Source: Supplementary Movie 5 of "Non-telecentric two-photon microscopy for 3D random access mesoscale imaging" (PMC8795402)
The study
The authors modify a two-photon microscope so that a diverging laser beam enters the objective, which changes the field of view and the size of the excitation spot, and test it on zebrafish, mice and fruit flies.

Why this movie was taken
It is a test of the largest field-of-view setting (nTC2, 3.5 mm). Two live 9-day-old zebrafish larvae, mounted head-to-head, are scanned in the same frame. Both are HuC:GCaMP6f, a calcium indicator under a pan-neuronal promoter, shown in greyscale (brighter when calcium rises). Full-field flashes of ultraviolet light were presented. The movie is not one continuous recording: it is the average over stimulus repeats, aligned to the light stimulus, looped 9 times and played at 10x real time. The scan was 512 x 128 pixels at 3.91 Hz. A title card comes first, then one panel with one fish on the left and one on the right, heads towards the centre. No clock or scale bar is visible in the frames supplied; the flash times within the loop are not stated.

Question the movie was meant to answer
Can activity be followed in two whole larval brains at once at this setting, and does the signal change, where and when, in each fish over the light-stimulus cycle?

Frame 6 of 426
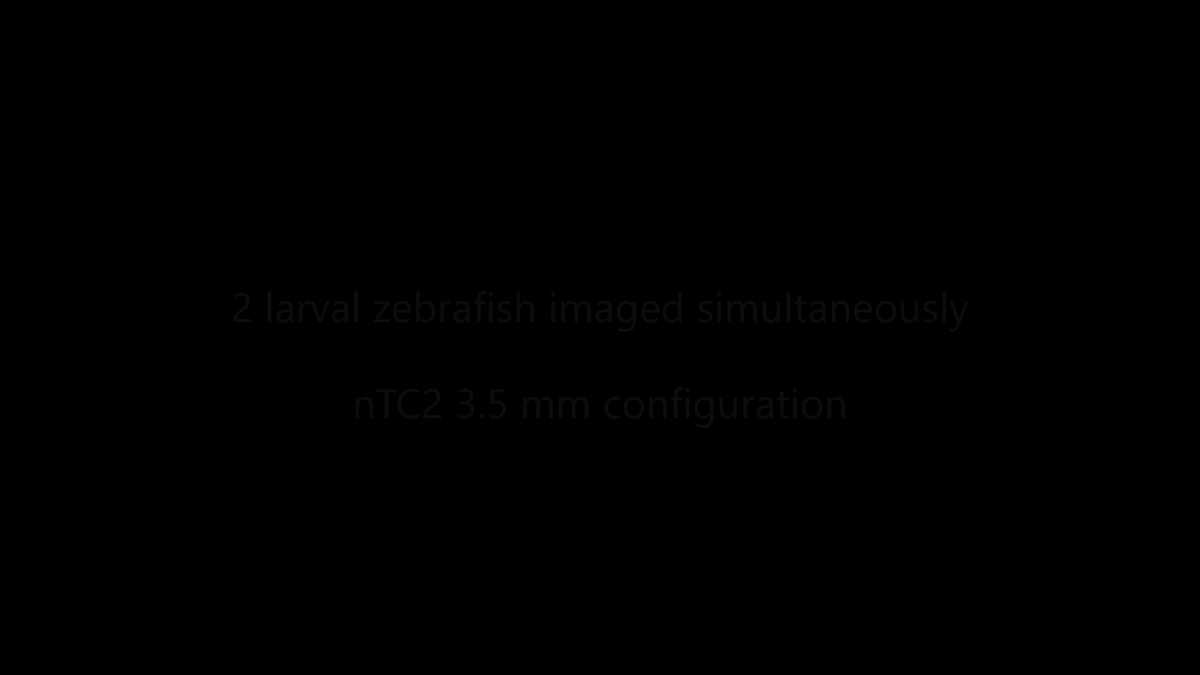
The system is a pair of larval zebrafish brains, each small and transparent enough at nine days for an intact, living animal to be imaged through the skin. HuC drives GCaMP6f in most neurons. When a neuron fires, calcium enters through voltage-gated channels and binds the sensor's calmodulin domain, and fluorescence rises. It then fades over hundreds of milliseconds or longer as calcium is cleared, so it reports spiking indirectly, here sampled about every 256 ms.

In larval zebrafish generally, ultraviolet light excites UV-sensitive cones, and retinal ganglion cells carry the signal across the midline to the opposite optic tectum and other visual centres. Pretectum, habenula and hindbrain can then be recruited, and the pineal and deep-brain photoreceptors sense light directly. A full-field flash should therefore engage both sides of each brain. Averaging over repeats favours responses locked to the flash and suppresses spontaneous activity, so any common timing in the two fish would probably reflect the shared stimulus. Flash light leaking into the detector could also brighten both at once, but without a neural pattern or calcium-like decay.

The brains' state cannot be judged yet: this frame holds only the fading-in title, with no tissue and no baseline.

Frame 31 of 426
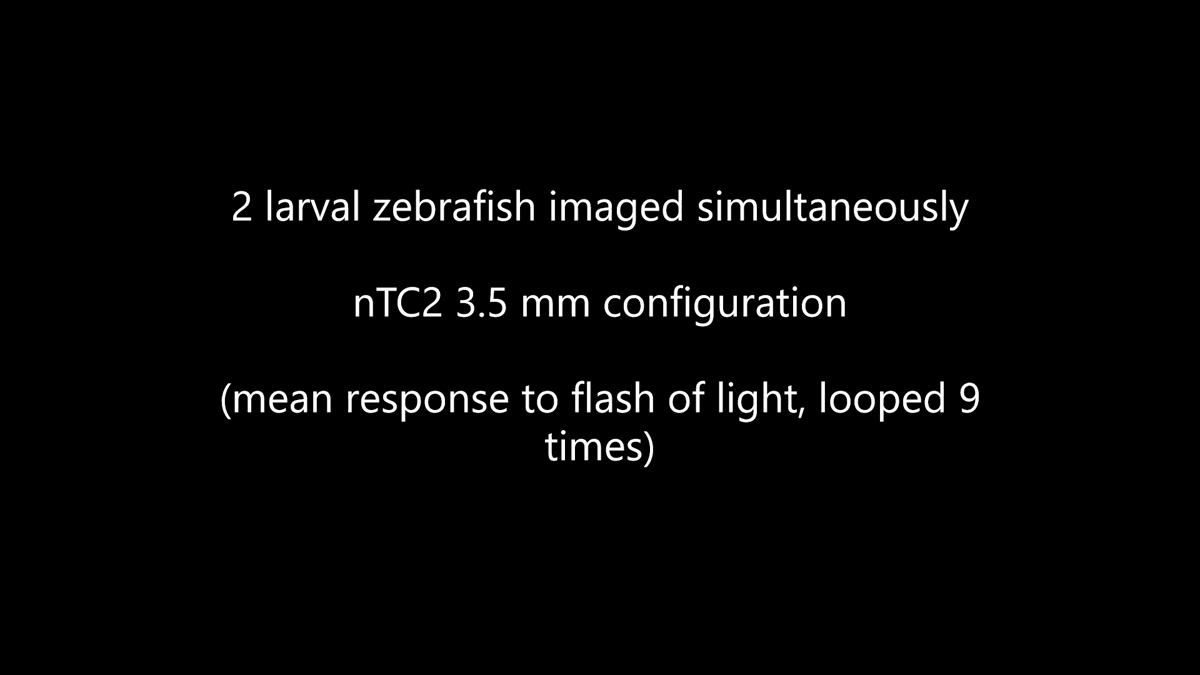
Neither brain is in view yet, so these frames say nothing about neuronal calcium; the only change is the title completing, and its brightening is a fade-in, not GCaMP6f signal.

The finished title, "mean response to flash of light, looped 9 times", does limit what the coming activity can tell us. Each loop replays one averaged cycle, so a population of neurons that brightens nine times has not been shown to respond nine separate times. In other work, larval zebrafish responses to repeated flashes can habituate, and behavioural state can change their size from trial to trial. Any such variation here is folded into the mean: a moderate rise could come from neurons that respond modestly to every flash or strongly to only a few. The useful comparison will be within a single cycle, between brain regions and between the two fish.

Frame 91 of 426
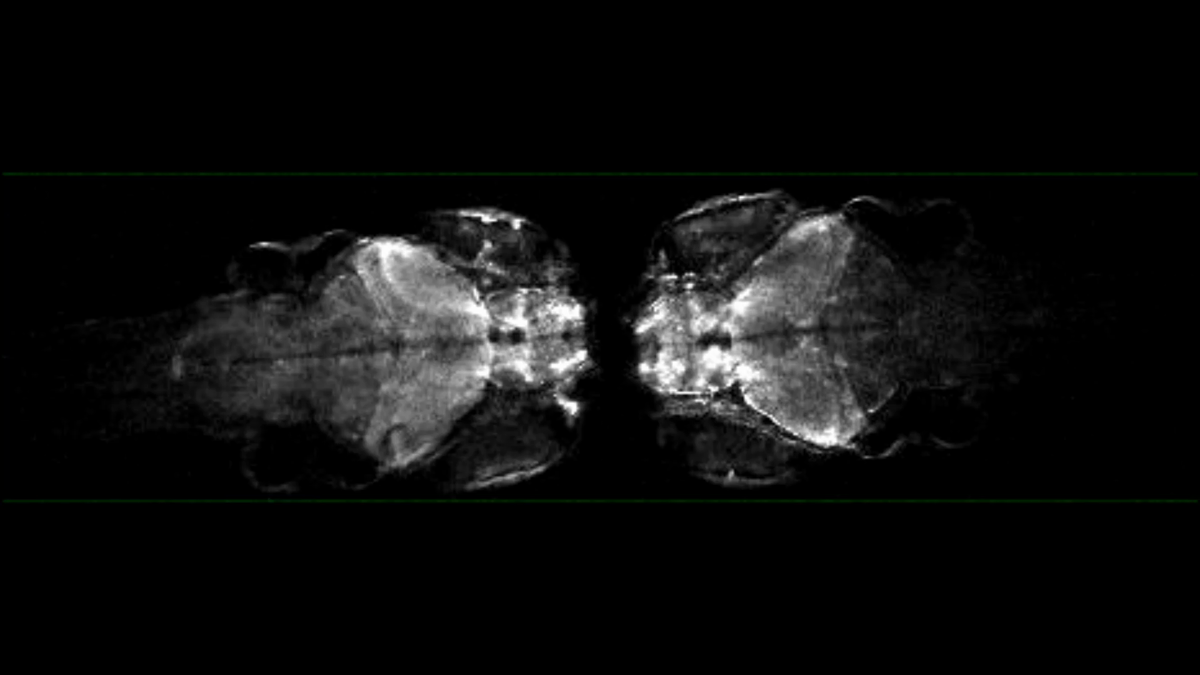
Both larval brains now come into view, but a single frame gives only their layout; it cannot show whether the neurons are at rest or partway through a response. The forebrains face each other across the gap and carry the strongest GCaMP6f signal. Behind each lie the paired optic tecta, the main targets of retinal axons and so the likeliest place for a flash-locked rise, flanked in front by the dark eyes, whose pigment probably blocks much of the light.

Fluorescence here mixes sensor expression, neuron density and calcium, so the bright forebrains and tectal margins need not be the most active regions. The left fish's hindbrain is visible well behind its tecta, whereas the right fish's is much dimmer. A tilt or depth difference, or weaker collection toward the field edge, could explain that without any difference in activity. Each region must therefore be compared with itself through the cycle.

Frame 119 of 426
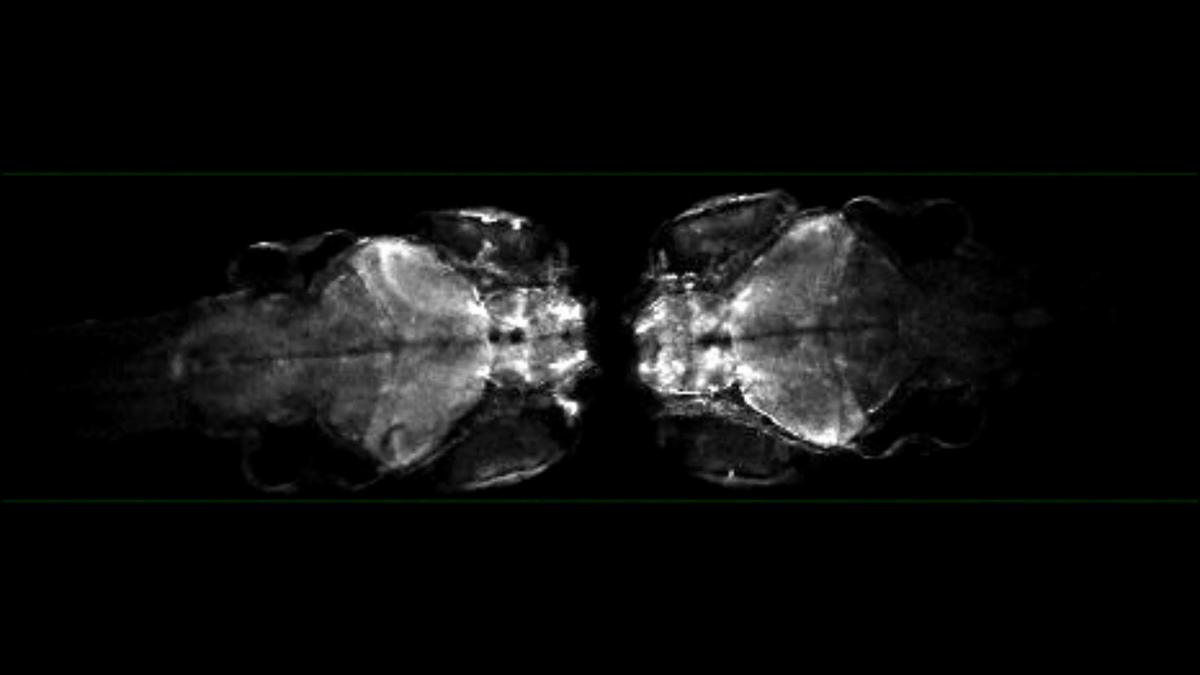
Both brains finish a calcium decline, rest, and then begin a new rise together. The decline is clearest beside the midline in the tecta, where GCaMP6f starts about 20% above its resting level in the right fish and about 10% in the left, and is close to rest by about frame 102. As the right forebrain also fades, calcium is probably being cleared after an earlier response whose start was not shown.

For roughly the next 15 frames neither brain changes by more than a few per cent. Then, in the last two frames, the front half of the tectum brightens on both sides of both fish, reaching about 12% in the right fish and 6% in the left. Its appearance in both lobes of two separate animals at once fits a shared visual drive reaching the retinal map from both eyes. Leaked flash light is unlikely, because the eyes and the outer tectal margin stay flat. The changes are small against a bright resting signal, so they are easily overlooked by eye. The flash time is still unknown, so the delay from light to response cannot be given.

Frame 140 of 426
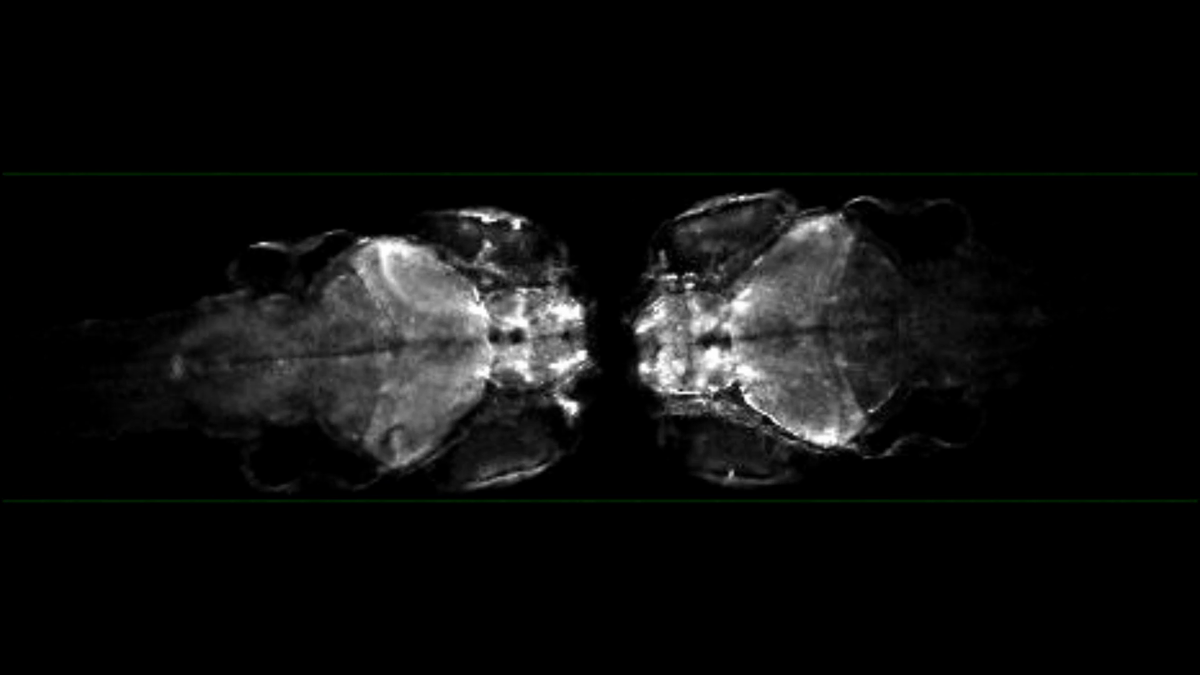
Both brains pass through a calcium response that begins in the tectum and spreads to other centres. The front half of the tectum peaks first on both sides, near frames 120 to 122, about 24% above rest in the right fish and 12% in the left. It then loses about half of that within a few frames and holds a lower level. Tectum beside the midline peaks a frame or two later, about 40% in the right fish and 16% in the left, and stays high for longer. The right hindbrain rises with it by about 27%, and the left hindbrain by only about 6%.

In the right fish, paired forebrain spots climb slowly to about 8% by frame 128; the left forebrain shows no such change. This order fits retinal input exciting the tectum, which then drives hindbrain and forebrain targets, although direct light-sensing or pretectal routes could contribute. The averaged cycle ends near frame 128, partway through the response, and its restart continues the decline to rest by about frame 139. The cycle holds 62 different scans, about 16 s at the stated scan rate, so one movie frame covers about 0.43 s. The percentages are of displayed brightness, so dim regions are the least certain.

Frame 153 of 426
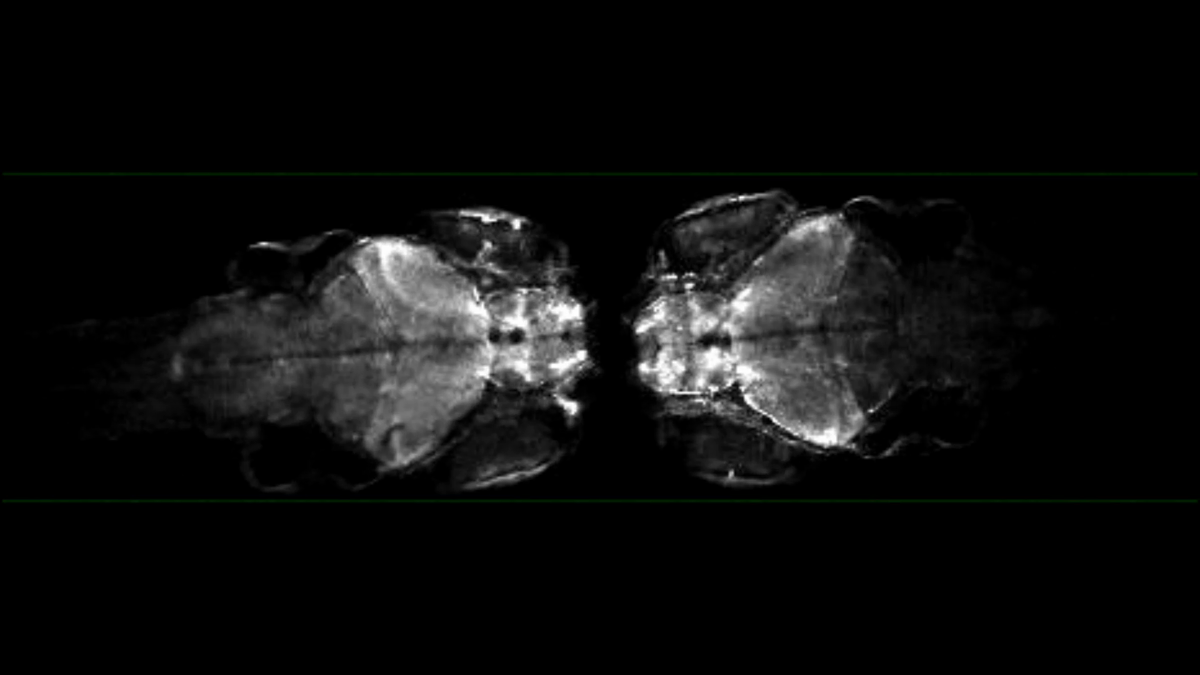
Both brains are at rest between replays of the response. Tecta, hindbrains and forebrains stay within about 1 to 4% of their resting GCaMP6f level through this stretch of about 5.5 s, with no ordered spread from one region to another. The right fish's patches beside the midline remain faintly visible at this level, so part of their brightness is resting fluorescence from dense or strongly expressing cells.

This pause is a useful baseline. Calcium has returned to rest in every region that responded, which means firing has fallen back and the sensor has emptied well before the next rise. The right forebrain spots drift slowly by about 4% from their low to their high point, and the right fish's tectum ripples by 1 to 2%. These are probably leftover spontaneous activity or noise in the average; they are much smaller than the earlier tectal rise, and replaying the same average cannot show whether they are reliable.

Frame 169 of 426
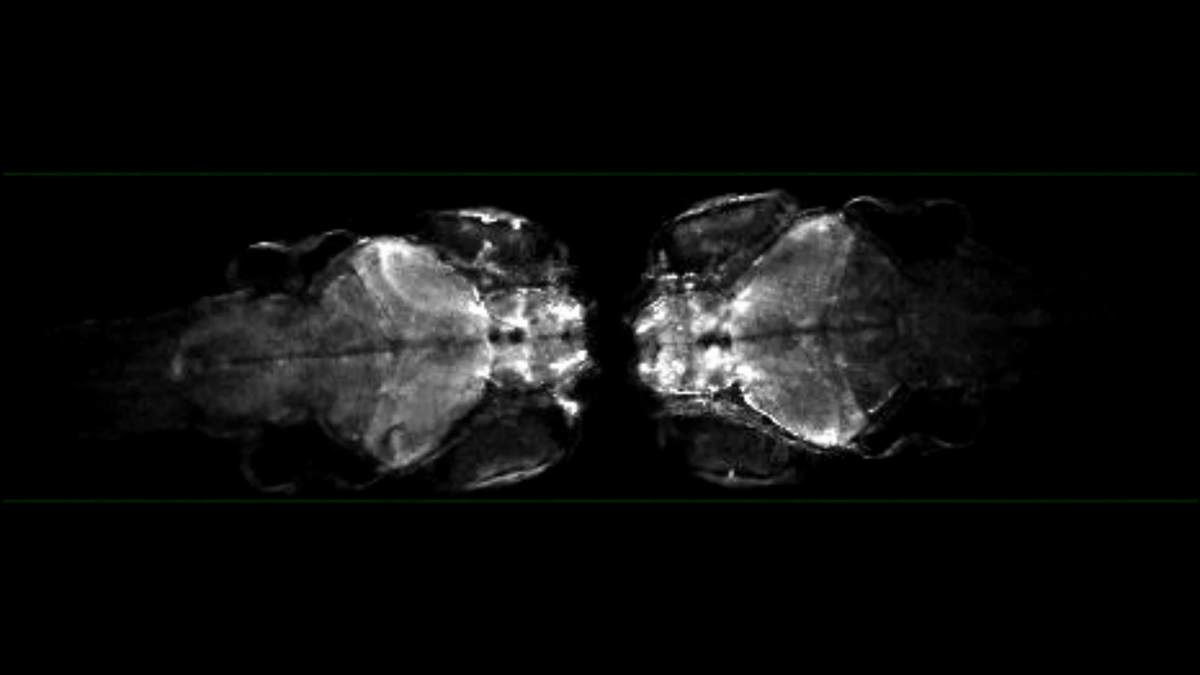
Both brains replay the flash-cycle response. The front tectum begins to brighten in both fish at about frame 155, peaks near frame 158 and then falls to a lower shoulder. The medial tectum follows, peaking near frame 160 in both animals, together with the right hindbrain. As the tectum declines, the right forebrain spots are still gaining signal. By the end all of these regions are fading.

The matching times in the two fish fit a stimulus they both saw. Their strengths differ: the right fish's front tectum rises about twice as far as the left's, and its hindbrain several times further. The left fish may have been less responsive or more habituated, or its strongest responders may lie above or below the imaged plane. Since the start comes about 37 frames after the previous one, this is the same averaged event shown again. It confirms where and when the change sits in the cycle but adds no new trial.

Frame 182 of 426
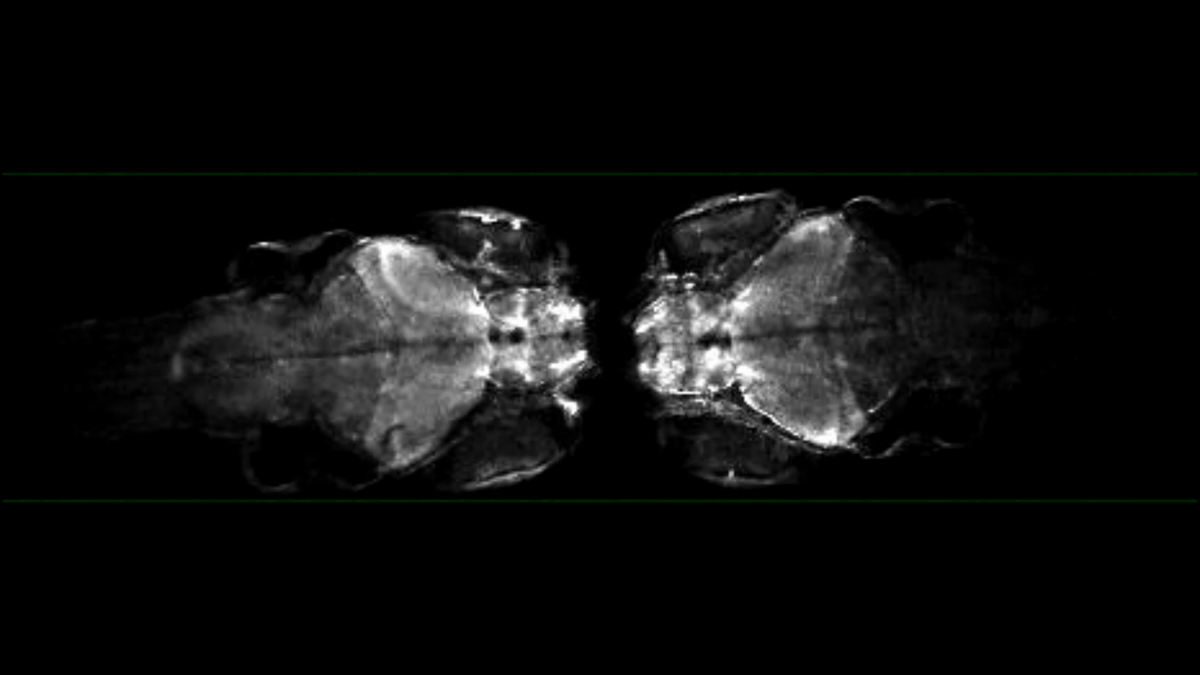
Both brains complete their recovery and come to rest. The medial tectum, still about 8 to 10% above rest in the right fish and about 5% in the left at the start, fades over roughly the first six frames, and the right forebrain spots fade with it. From about frame 176 no region of either brain differs from its resting level by more than a few per cent.

The last regions to recover are those that held their signal longest, the medial tectum and the right forebrain. The front tectum, which peaked first, has almost nothing left to lose. At about 0.43 s per frame, the remaining fade takes 2 to 3 s. That is slow for GCaMP6f after a few spikes, so firing in these places probably tapers off rather than stopping at once. The small medial patch that persists is resting fluorescence, not continuing activity.

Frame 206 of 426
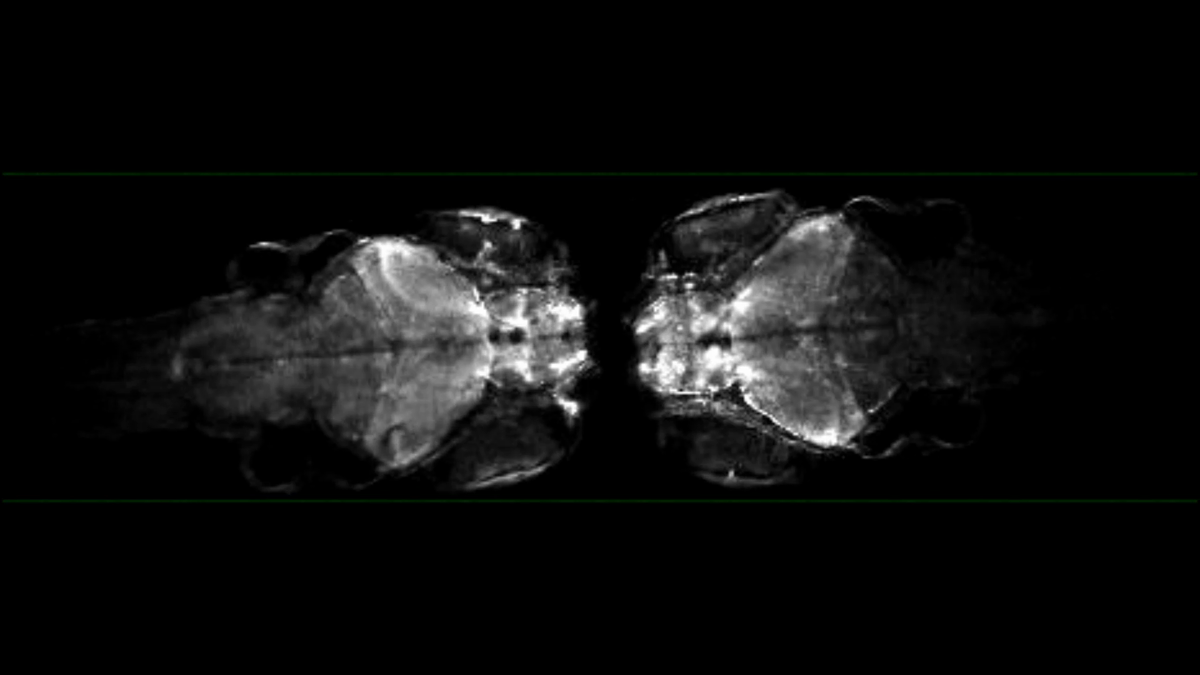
Both brains rest, then go through the averaged response again. After about nine quiet frames the front tectum brightens on both sides of both fish from about frame 192 and peaks by frame 195. The medial tectum peaks near frame 197, as do the hindbrains, strongly in the right fish and weakly in the left. All are falling by the end.

The response changes position within the tectum as it proceeds. The early part lies in the front half, away from the midline. The later, longer part sits beside the midline toward the rear, on both sides in the right fish and mainly on one side in the left. In larval zebrafish, retinal axons end in the tectal neuropil and most tectal cell bodies lie deeper, near the midline. The shift could therefore mark input fibres followed by the cells they drive, although this imaging cannot tell fibres from cell bodies. The cycle closes near frame 202 while the response is still decaying, and it resumes at a similar level, as repeated flashes at a fixed interval would produce.

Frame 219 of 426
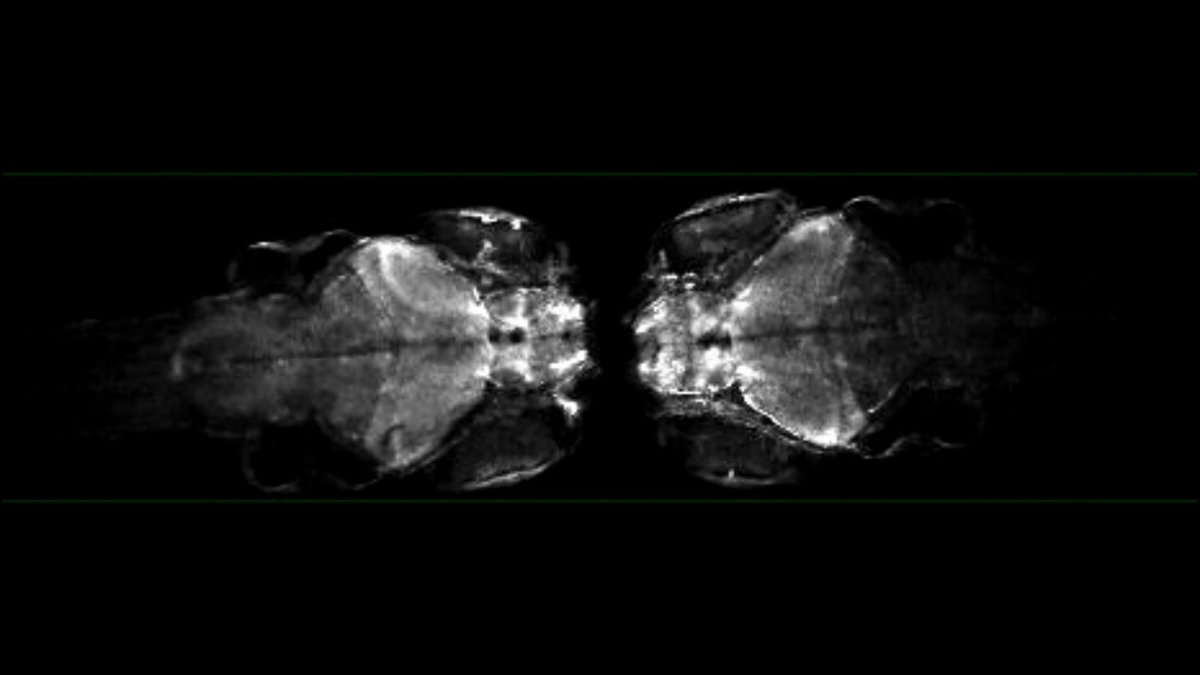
Both brains return to rest after the replayed response. The right medial tectum falls from about 12% above rest to its resting level over roughly six or seven frames, and the left medial tectum and the right forebrain spots fade over the same frames. The front tectum is within 2% of rest almost from the start. After about frame 213 all regions stay quiet.

The two fish share this fall, so the local recovery is not peculiar to one animal. The medial decline takes about 3 s at 0.43 s per frame. GCaMP6f unbinds calcium faster than that after brief firing, so the medial cells, or the fibres that excite them, probably keep firing at a declining rate. The smooth fade without rebound fits the end of a drive rather than a second event.

